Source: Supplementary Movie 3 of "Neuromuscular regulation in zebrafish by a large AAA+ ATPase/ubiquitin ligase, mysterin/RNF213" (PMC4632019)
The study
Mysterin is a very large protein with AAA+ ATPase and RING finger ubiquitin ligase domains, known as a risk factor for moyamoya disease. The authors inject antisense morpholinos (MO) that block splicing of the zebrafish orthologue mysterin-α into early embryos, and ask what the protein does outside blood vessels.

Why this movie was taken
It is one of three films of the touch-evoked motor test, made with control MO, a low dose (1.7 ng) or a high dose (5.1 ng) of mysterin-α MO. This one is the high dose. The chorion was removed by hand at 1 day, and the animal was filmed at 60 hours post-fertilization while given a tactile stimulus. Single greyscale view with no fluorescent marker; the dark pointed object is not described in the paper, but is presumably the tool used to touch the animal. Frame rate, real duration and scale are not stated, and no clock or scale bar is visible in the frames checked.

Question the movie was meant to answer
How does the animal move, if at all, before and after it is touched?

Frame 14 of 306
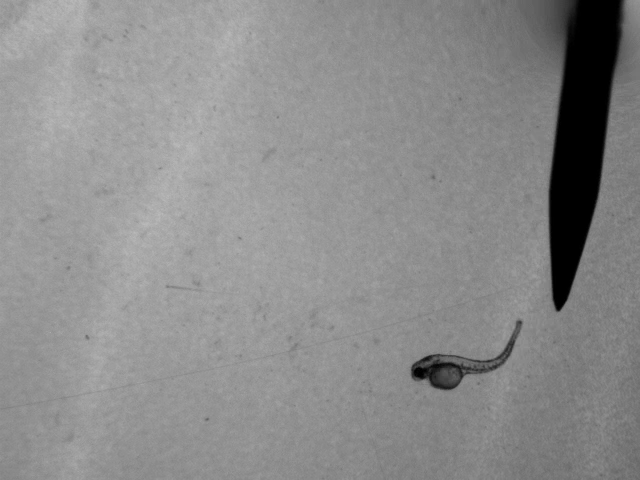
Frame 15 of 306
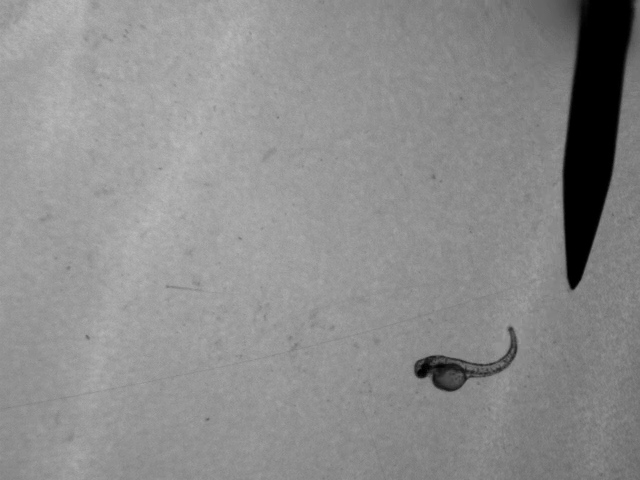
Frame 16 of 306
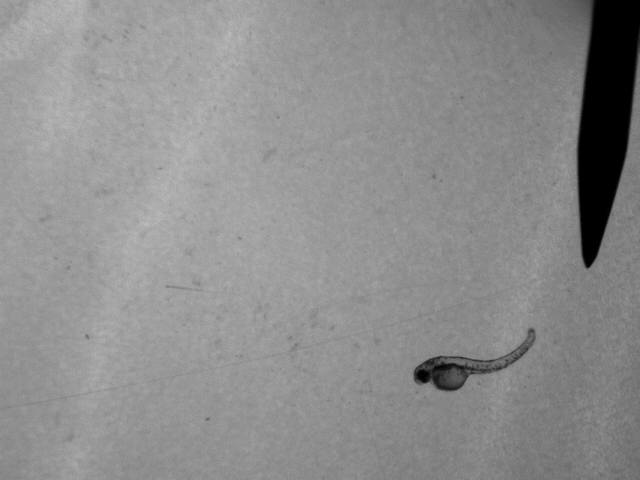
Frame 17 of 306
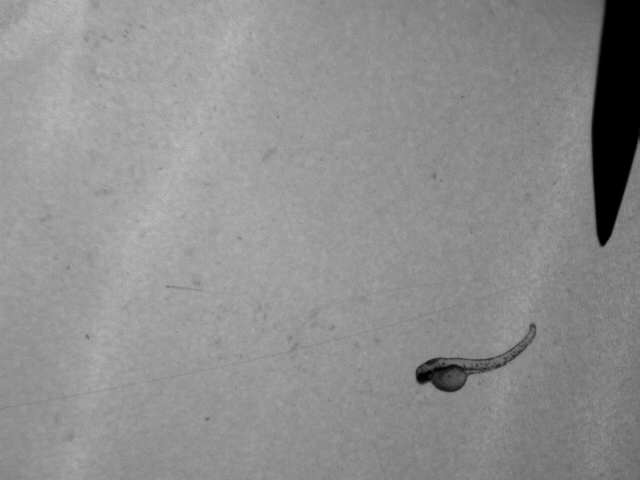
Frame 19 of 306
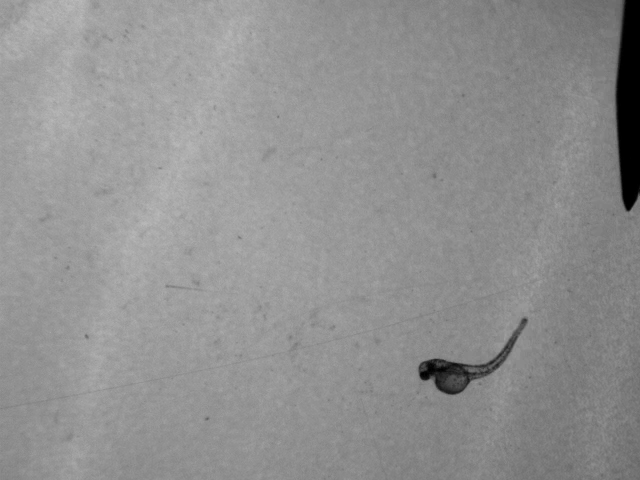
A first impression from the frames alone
The response builds up instead of starting at its strongest. Seen: the first bend is shallower than the control's C-bend. About ten right bends up to frame 60 bring little travel, left strokes become clear only from about frame 64, and travel per beat keeps rising to about frame 177 while the beat stays at five frames or slows slightly. Established: a touch escape usually begins with its largest bend and fastest swimming, then declines. Inference: this warm-up with repeated use could reflect progressive recruitment of motor neurons, facilitation at neuromuscular synapses with low initial release, or muscle whose force rises over the first contractions. The simpler rival is that the animal began on its side, so early strokes pointed partly at the viewer and pushed poorly.

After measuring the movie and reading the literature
A weakened fish larva takes off late
After a touch, a strongly mysterin-depleted zebrafish larva beat its tail steadily but hardly travelled for about a third of a second, then sped up roughly tenfold as its leftward strokes grew; rolling off its side explains part of this, and the cause of the rest is untested.

The decisive test is missing: no high-dose larva that starts upright, and no control that starts on its side, is available. What follows is what can be seen, in one high-dose movie and stills of two more animals.

A touched zebrafish larva normally answers with its biggest bend first. The control does this, covering 23-25 px per frame from its first beats. The high-dose mysterin morphant beats every five frames, about 40 Hz if Figure 1c's times hold, yet for some sixty frames almost stays put. It then accelerates from below 1 to about 5 px per frame, levels off near frame 130 and slows after about 160.

The first reader's account needs a correction. The earliest right bends are among the largest of the bout; they shrink by frame 61 and then partly recover. What grows most is the left stroke, from not crossing the midline to above 80 degrees.

Posture matters. The larva starts on its side and rolls upright between frames 14 and about 60. The low-dose larva begins on the same side. Its visible bends also grow as it rolls, so roll can create an apparent build-up. But it travels fastest in its first tracked beats, while still side-on. That argues that lying on the side need not delay departure, with the caution that the dose differs and the tool may have pushed it.

Roll at the start cannot be everything. From frame 46 to 121 the high-dose larva's mean tilt shows no trend, yet bend range more than doubles and speed rises about tenfold. Against a purely muscular reading, its rocking within each beat shrank over the same frames, and more so near 124, when the left stroke jumped and the image sharpened slightly. It may have come free of the dish; contact itself was not seen.

The paper gives only mean speeds. Its stills show two more high-dose embryos that barely move for 600-800 ms and then cross the field. Late take-off therefore appears in 3 of 3 high-dose animals shown, all starting side-on, so posture and dose are entangled.

I favour a mainly mechanical cause, a weak larva righting and freeing itself, at about 50%. Recruitment, facilitation or rising muscle force stands at about 30%, all untested. The nearest paper I opened describes a lost fast escape with normal swimming, others fading or slowed escapes; none describes this rise. The search covered ten queries in open papers. Filming upright, head-fixed morphants would settle it.

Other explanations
1. PROJECTION ONLY: about 10%. For: in the low-dose movie visible bend range grows from 50-69 to 156 deg as width falls from 16-17 to about 11 px, while travel is fastest at the start (8.1 falling to 5.7 px/frame). Roll can therefore fake a bend build-up. Against: it cannot fake tenfold travel. A tipped-ellipse estimate of about 49 deg tilt hides a factor of about 1.5 (inference), too little for left peaks going from -11 to +52 deg.
2. SIDE-LYING ITSELF PREVENTS THRUST: about 5% alone. Against: 1 of 1 low-dose movie has a larva, side-on on the same side, travelling at its top speed in its first tracked beats. Weaknesses of this test: different dose, the tool was touching it until about frame 61 and may have pushed it, it is longer in the image (171 versus 141 px), and its speed rose again at the end (7.3 px/frame in the last beat).
3. PROGRESSIVE RECRUITMENT, SYNAPTIC FACILITATION OR RISING MUSCLE FORCE: about 30%. For: growth at a fixed beat rate without a trend in mean roll; the paper reports misprojected primary motor axons and thin fast muscle. Against: right bends start large, so a general warm-up should affect both sides; wobble shrinks alongside; nothing separates nerve, synapse and muscle.
4. RIGHT-SIDE CONTRACTION THAT SLOWLY RELEASES: about 5%. For: mean curvature goes from -64 deg to about 0. Against: most of that shift accompanies the roll.

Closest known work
Nearest opened: PMC10656102 (passages): primary motoneurons give the strong initiating bend; cacna1ab mutants lose release there, make no fast escape, and keep normal fictive swimming (citing Wen 2020). Same: weak start with rhythm kept. Different: no gradual growth described.
PMC4408355 (opened, passages): twitch once larvae respond, then weaken and stop after a few bends, the opposite course.
PMC12180146 (opened, passages): dystrophin-deficient larvae have slower strokes with near-normal amplitude; here the beat is steady and visible amplitude changes.
PMC4632019 (opened): the source; late take-off displayed, not described.
Not opened, abstracts only: PMC10006170 (righting after roll), PMC4118878 and PMC3052176 (myotonia, warm-up), PMC11697752 and PMC8970435 (recruitment with movement strength).
What is left as new: a beat-by-beat description of one late, mainly left-sided build-up.

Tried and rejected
Projected midline length as a sign of out-of-plane bends: dips a few per cent in left phases early and late, confounded by path smoothing; not used. Tip angle against the head-yolk line is biased when side-on, so I repeated it with tail-only curvature; both show large early right bends and growing left ones. Frame repeats: none. Zoom or size change: midline length steady at 138-145 px. Control as a test of posture: it starts near upright and gives four measured beats, undersampled at three to four frames each. It starts strongest (curvature -133; 23-25 px/frame, then 8 as it nears the edge and leaves), but cannot test side-lying.

